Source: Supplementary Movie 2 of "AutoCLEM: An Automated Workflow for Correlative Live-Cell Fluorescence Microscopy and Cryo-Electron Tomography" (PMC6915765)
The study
The authors grow cells on gold or nickel finder EM grids, film them live by light microscopy, freeze them and image the same places by cryo-electron tomography. Fluorescent beads on the grid serve as position markers to align the two kinds of image. The cells cultured on grids in the paper are human umbilical vein endothelial cells (HUVEC); the legend of this movie does not name the cell type.

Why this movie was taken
It is a test of bead placement, with the beads on the same side of the grid as the settled cells. Grey appears to be transmitted light (DIC in the paper's other images); blue is bead fluorescence (200 nm blue beads in the main protocol; size not stated here). There is no cell dye or virus colour in the frames. The single panel shows one grid square: dark grid bars surround a carbon film with a regular array of round holes (2 µm wide if the R2/2 grid was used). The legend mentions 24 hours; the frame interval is not given, and no clock or scale bar is visible.

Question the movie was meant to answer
How do the beads and the cells on the same side of the grid behave over time, and do bead positions change or stay fixed?

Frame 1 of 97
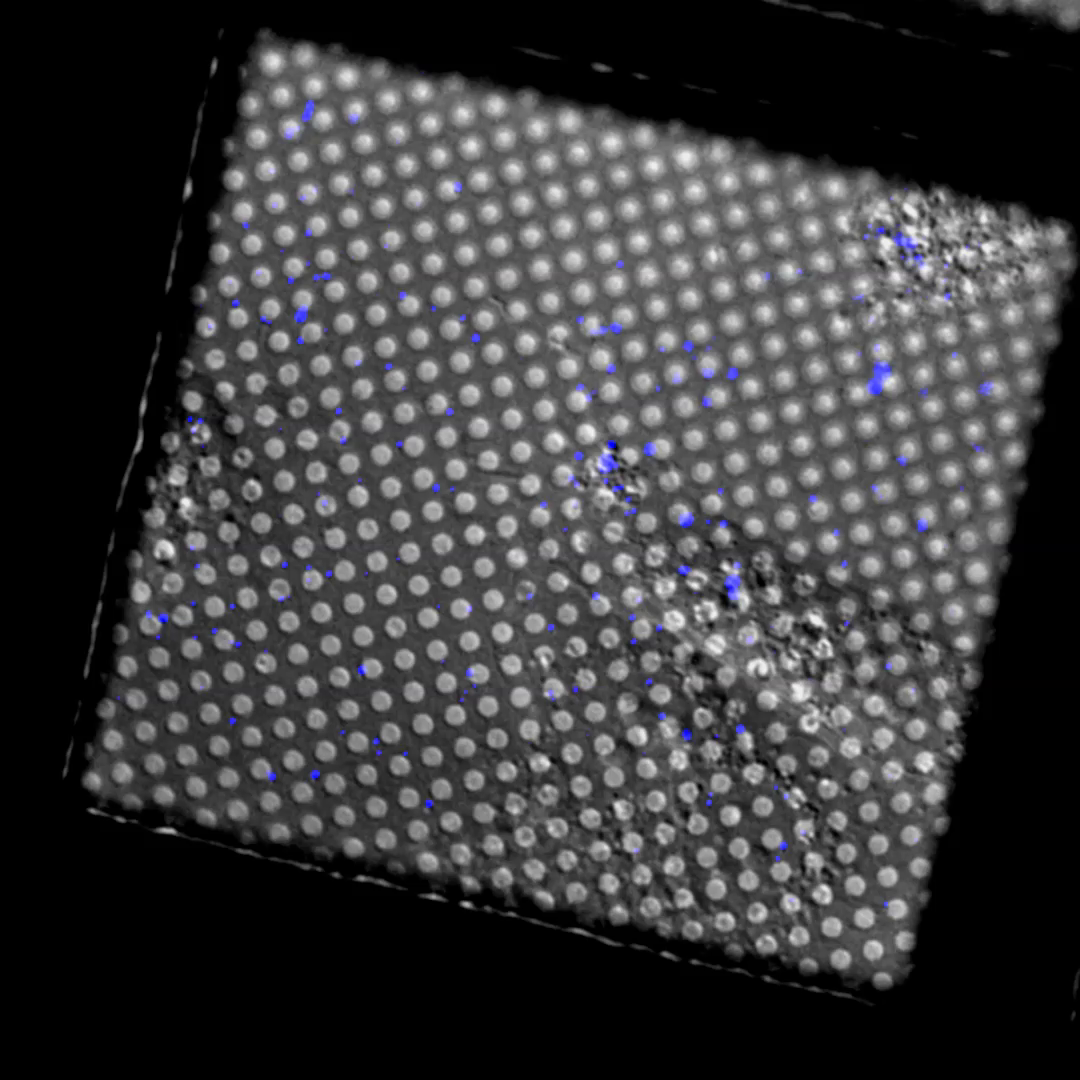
Adherent cells, probably endothelial (HUVEC are used elsewhere in the paper), are living on a perforated carbon film, sharing its upper face with fluorescent beads. Such cells normally grip a surface through integrin adhesions, push out thin actin-driven lamellae and pull rearward on whatever they hold. Their actin flow can carry attached particles toward the cell centre, and endothelial cells can also engulf particles of a few hundred nanometres. The experiment therefore asks whether the beads stay bound to the carbon as fixed landmarks or become cargo for the cells.

At the start, the cells are already attached and spread. The largest cell-covered area runs from mid-square toward one side and the lower edge, where granular, organelle-rich cytoplasm distorts the outlines of the holes beneath it. Other granular cell regions occupy one corner and the opposite edge, and a small patch, perhaps a protrusion or a cell fragment, lies near the centre. Elsewhere the holes look clean, so the film is either bare or covered by lamellae too thin to resolve.

Many beads sit singly on apparently open film, while clumps lie on the central patch and on two of the granular regions. Cells may have gathered these, but beads also aggregate by themselves; one large clump lies on apparently open film. Only movement will separate these possibilities, and whether any bead is inside a cell cannot be seen here.

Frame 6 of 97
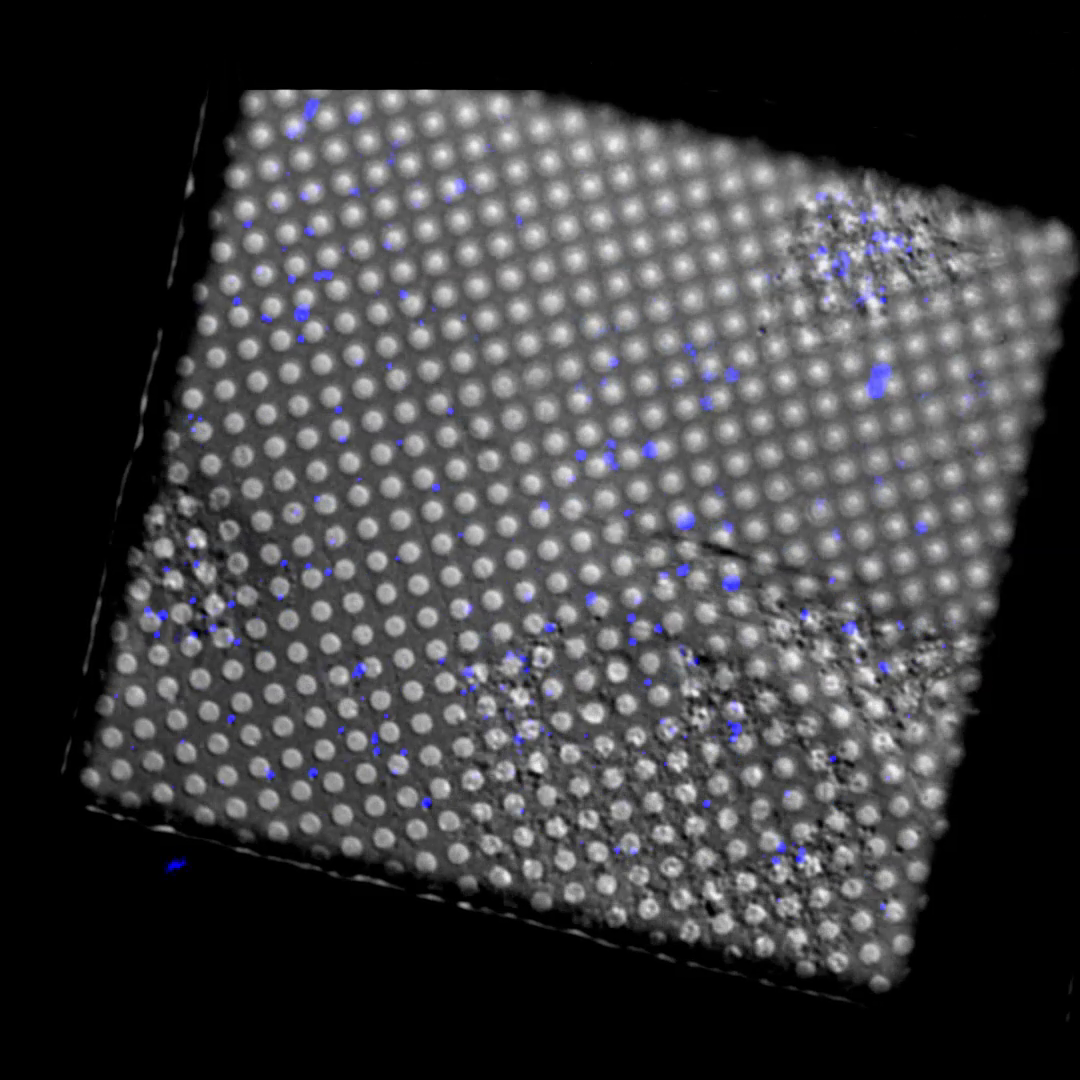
The cells are migrating across the film and reshaping it bead by bead, so the beads now look like two populations: fixed landmarks and cargo. The corner cell's granular body has moved inward by about two hole spacings, and its compact bead group has become a larger, scattered, shifting set, as expected if beads ride on or inside moving cytoplasm. The edge cell has slid along the bar onto film that already held beads. The large cell area has redistributed, with a new bead-rich granular zone at its flank.

The small central patch vanished by the next frame, which favours a retracted protrusion over a fragment. Some of its beads stayed behind, as did part of a clump at the large area's margin, so cell contact alone does not dislodge every bead.

The large clump and many single beads on open film have not moved. A few others there have disappeared or faded, perhaps swept up by unresolved thin lamellae, though local defocus could also hide them.

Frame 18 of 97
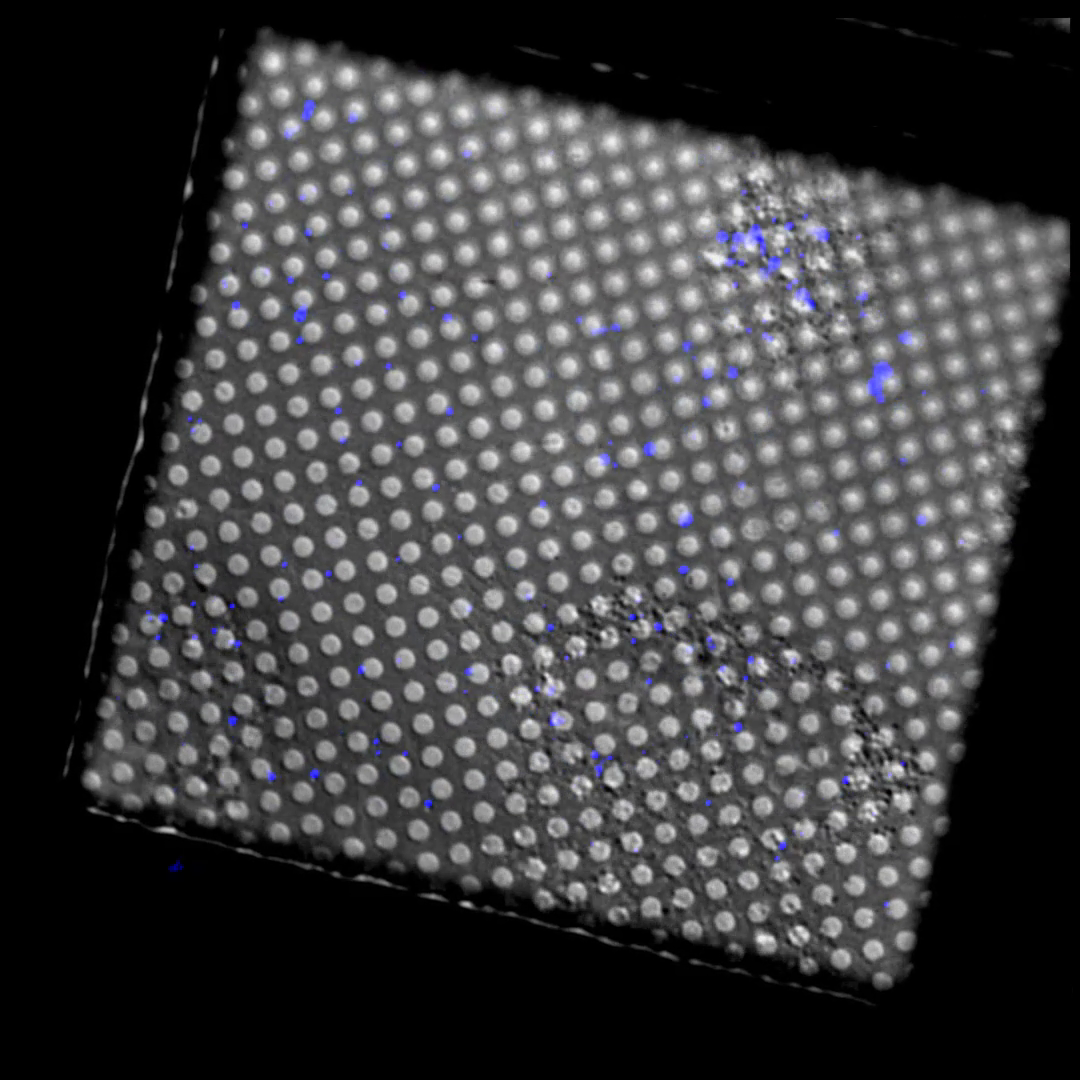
The cells keep crawling, and bead transport follows their bodies. The corner cell moves nearly three more hole spacings along the bar, most of it in the first half of the interval, then halts. Its beads travel with it, bunching toward its advancing side. They must be held on or inside the cell, although which of the two is not resolved.

The large cell area pulls away from the adjacent bar early on, and its granular cytoplasm then settles into an arc around a smoother zone, possibly a nucleus. The edge cell slides along its bar and thins out. Several beads it covered remain in place while others are gone, so a cell can pass over bound beads without picking them up.

On apparently open film, the large two-lobed clump and many single beads hold position, but one loose bead drifts more than a hole spacing until it reaches the clump's edge, and others vanish or newly appear. Small ruffle-like textures flit across this region, which favours thin lamellae over bare carbon. Local defocus alone would not explain the drift. Bead stability is probably set by how firmly each bead sticks to the carbon compared with the cell's pull. In other work, surface chemistry decided whether migrating cells could clear beads of about this size from a substrate (PMC2195451).

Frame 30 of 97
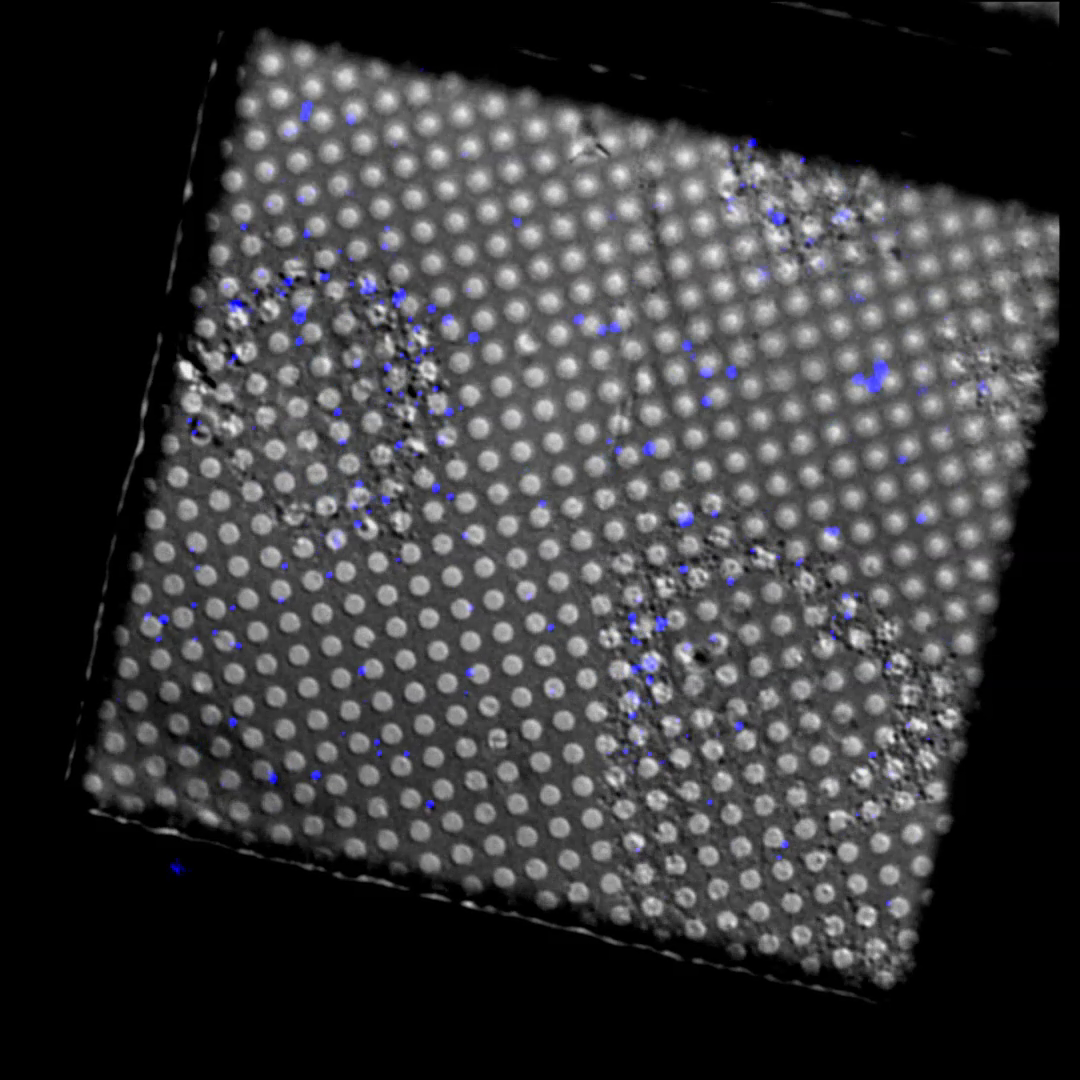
A new cell crawls in from over the grid bar, and it tests both bead behaviours at once. It reaches the film partway through the interval, then spreads quickly into a granular ring with many more beads than this area held before. The extra beads advance with its organelle-rich front, so it probably collected them elsewhere and holds them on its surface or in vesicles. Beneath it, a small clump and several single beads keep their places, so beads stuck firmly to the carbon can resist a migrating cell.

The edge cell withdraws past the bar. A bead group shifts briefly within it and leaves, while other beads stay on the film it vacates. The corner cell retreats toward its bar, and much of its bead load goes too. Granular cytoplasm enters from the bar between the corner and the large cell. The large cell shifts its bead-rich flank about two hole spacings away from the newcomer's side.

On apparently open film, a loose bead, probably the one that had been drifting there, comes to lie against the side of the large clump, making a third lobe beside its two fixed ones. Beads can thus gather on the film without a resolved cell body touching them.

The newcomer and the large cell share the same layout, a smooth zone ringed by granules. This strengthens the reading of a nucleus surrounded by organelles, though no marker confirms it.

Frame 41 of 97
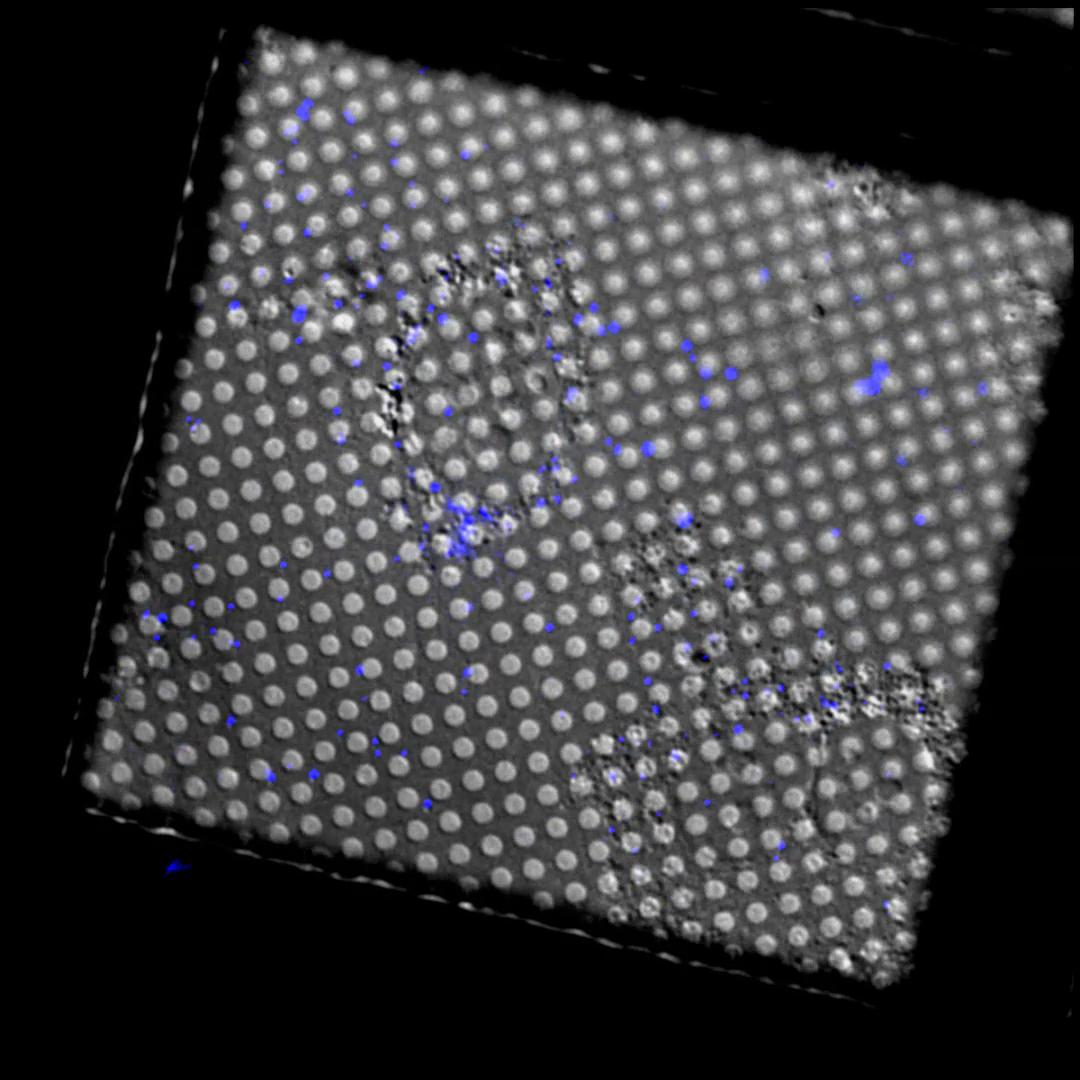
The newcomer crawls steadily inward by about four hole spacings, and its beads sort into fixed and carried more clearly than before. Several beads that lay ahead of its organelle ring now lie inside that ring at unchanged positions, and the clump it passed over stays behind, so these beads probably remain bound to the carbon. Its carried load moves with it and also rearranges inside it: beads spread along the front and flanks gather into a dense cluster at one end of the ring. This suits endocytosed beads moving toward a perinuclear endosome or lysosome pool, though cortical actin flow could gather surface-bound beads too. The smooth zone travels with the granules around it, as a nucleus would. It spans roughly 4.5 by 6.5 hole spacings, about 18 by 26 µm if the holes are R2/2, which is large for an endothelial nucleus, so it probably includes organelle-poor cytoplasm as well. A small bead-bearing granular patch lags behind, probably a retracting tail.

The corner cell leaves most of the film early, and most of its beads leave with it. The large cell's ring buckles into a granular band, dispersing its flank beads, while several beads along its former margin hold position.

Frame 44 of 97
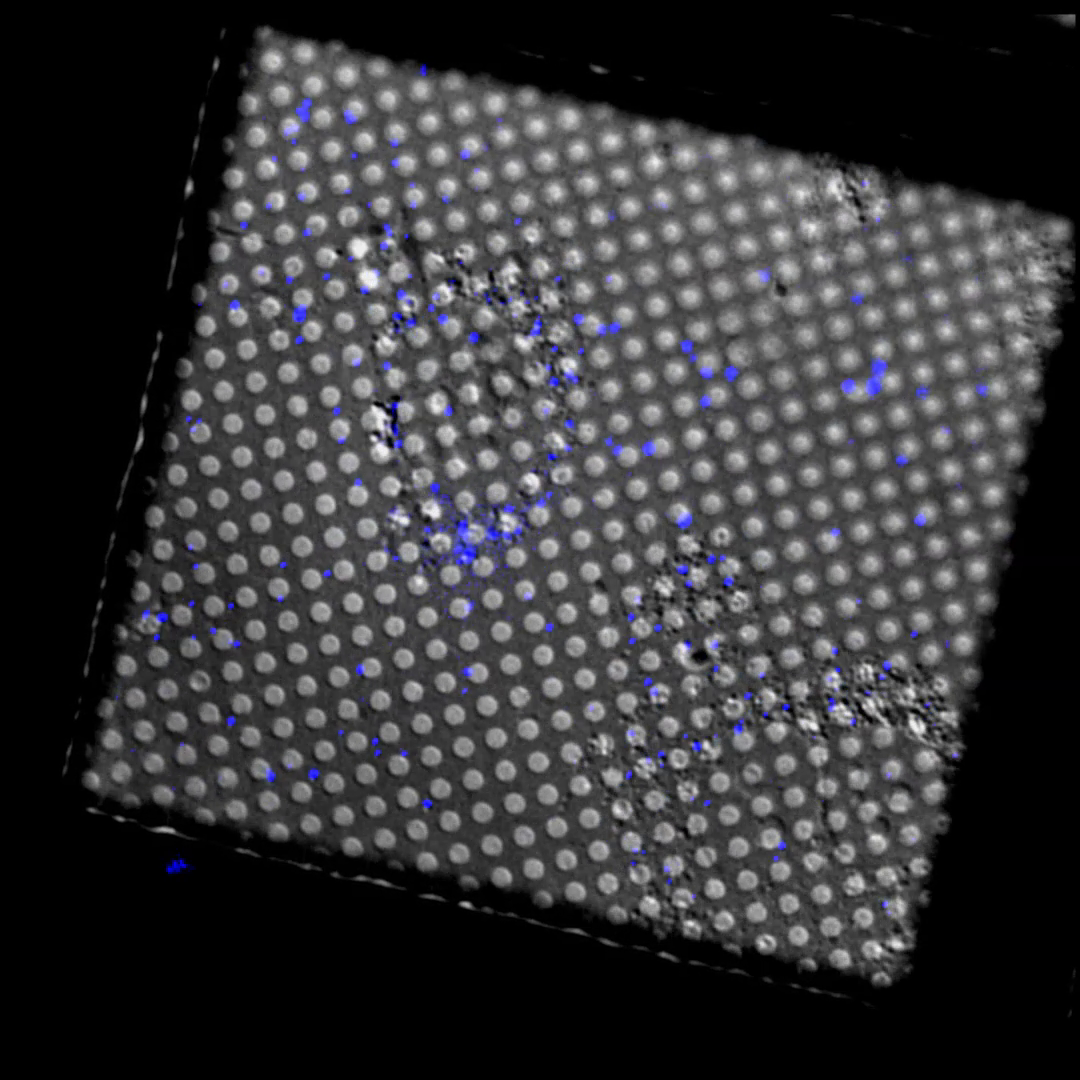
The newcomer has paused its advance and is pulling in its rear. The lagging granular patch draws away from the film at its outer side and narrows toward the cell body, and at the next frame a bead group appears at that corner of the organelle ring and stays there. The tail probably delivered these beads, as expected when actomyosin contraction retracts a rear whose cargo is held on or inside the cell. The neighbouring bead clump keeps its place, supporting firm binding to the carbon.

The ring flattens along its outer end, while the dense bead cluster at its inner end persists and spreads slightly along the rim. A stable collection beside the smooth zone still suits perinuclear vesicles. Two beads within that zone do not move, so they probably lie beneath the cell.

The large cell's flank patch becomes more compact. On apparently open film, the bead that had come to lie against the large clump edges about half a hole spacing away from it. The clump's two original lobes stay put, so this is a loose bead leaving and not a landmark giving way.

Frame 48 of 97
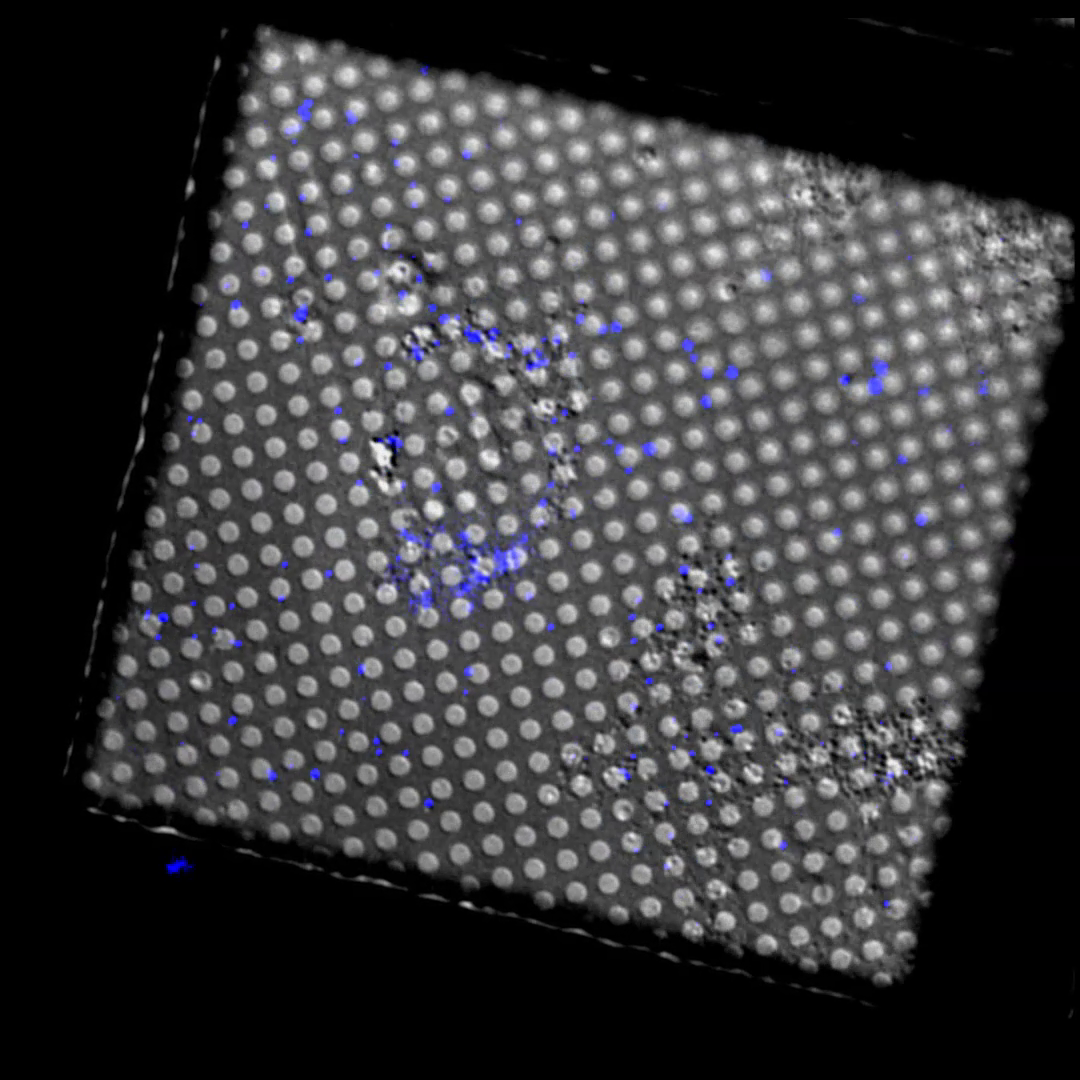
The newcomer resumes crawling inward, with its rear now moving faster than its front. Its rear organelle rim advances about two hole spacings and its front about one, so the ring shortens, as expected when actomyosin contraction pulls the rear forward. Beads gather in clumps along the incoming rear rim, probably carried or swept together. The dense front cluster first stays compact, then spreads widely along the front in the last two frames. It is therefore not a settled perinuclear store; vesicle dispersal or surface flow could loosen it.

The bead inside the smooth zone stays put, and beads along the outer flank remain while a bright refractile body beside them travels inward with the cell, supporting attachment to carbon.

The large cell's band and flank patch shift by about one spacing, yet most flank beads keep their places. My earlier picture of that flank as moving cargo now fits only some of its beads. Granular cytoplasm spreads back onto the film at the corner and along the adjacent bar, without an obvious bead load.

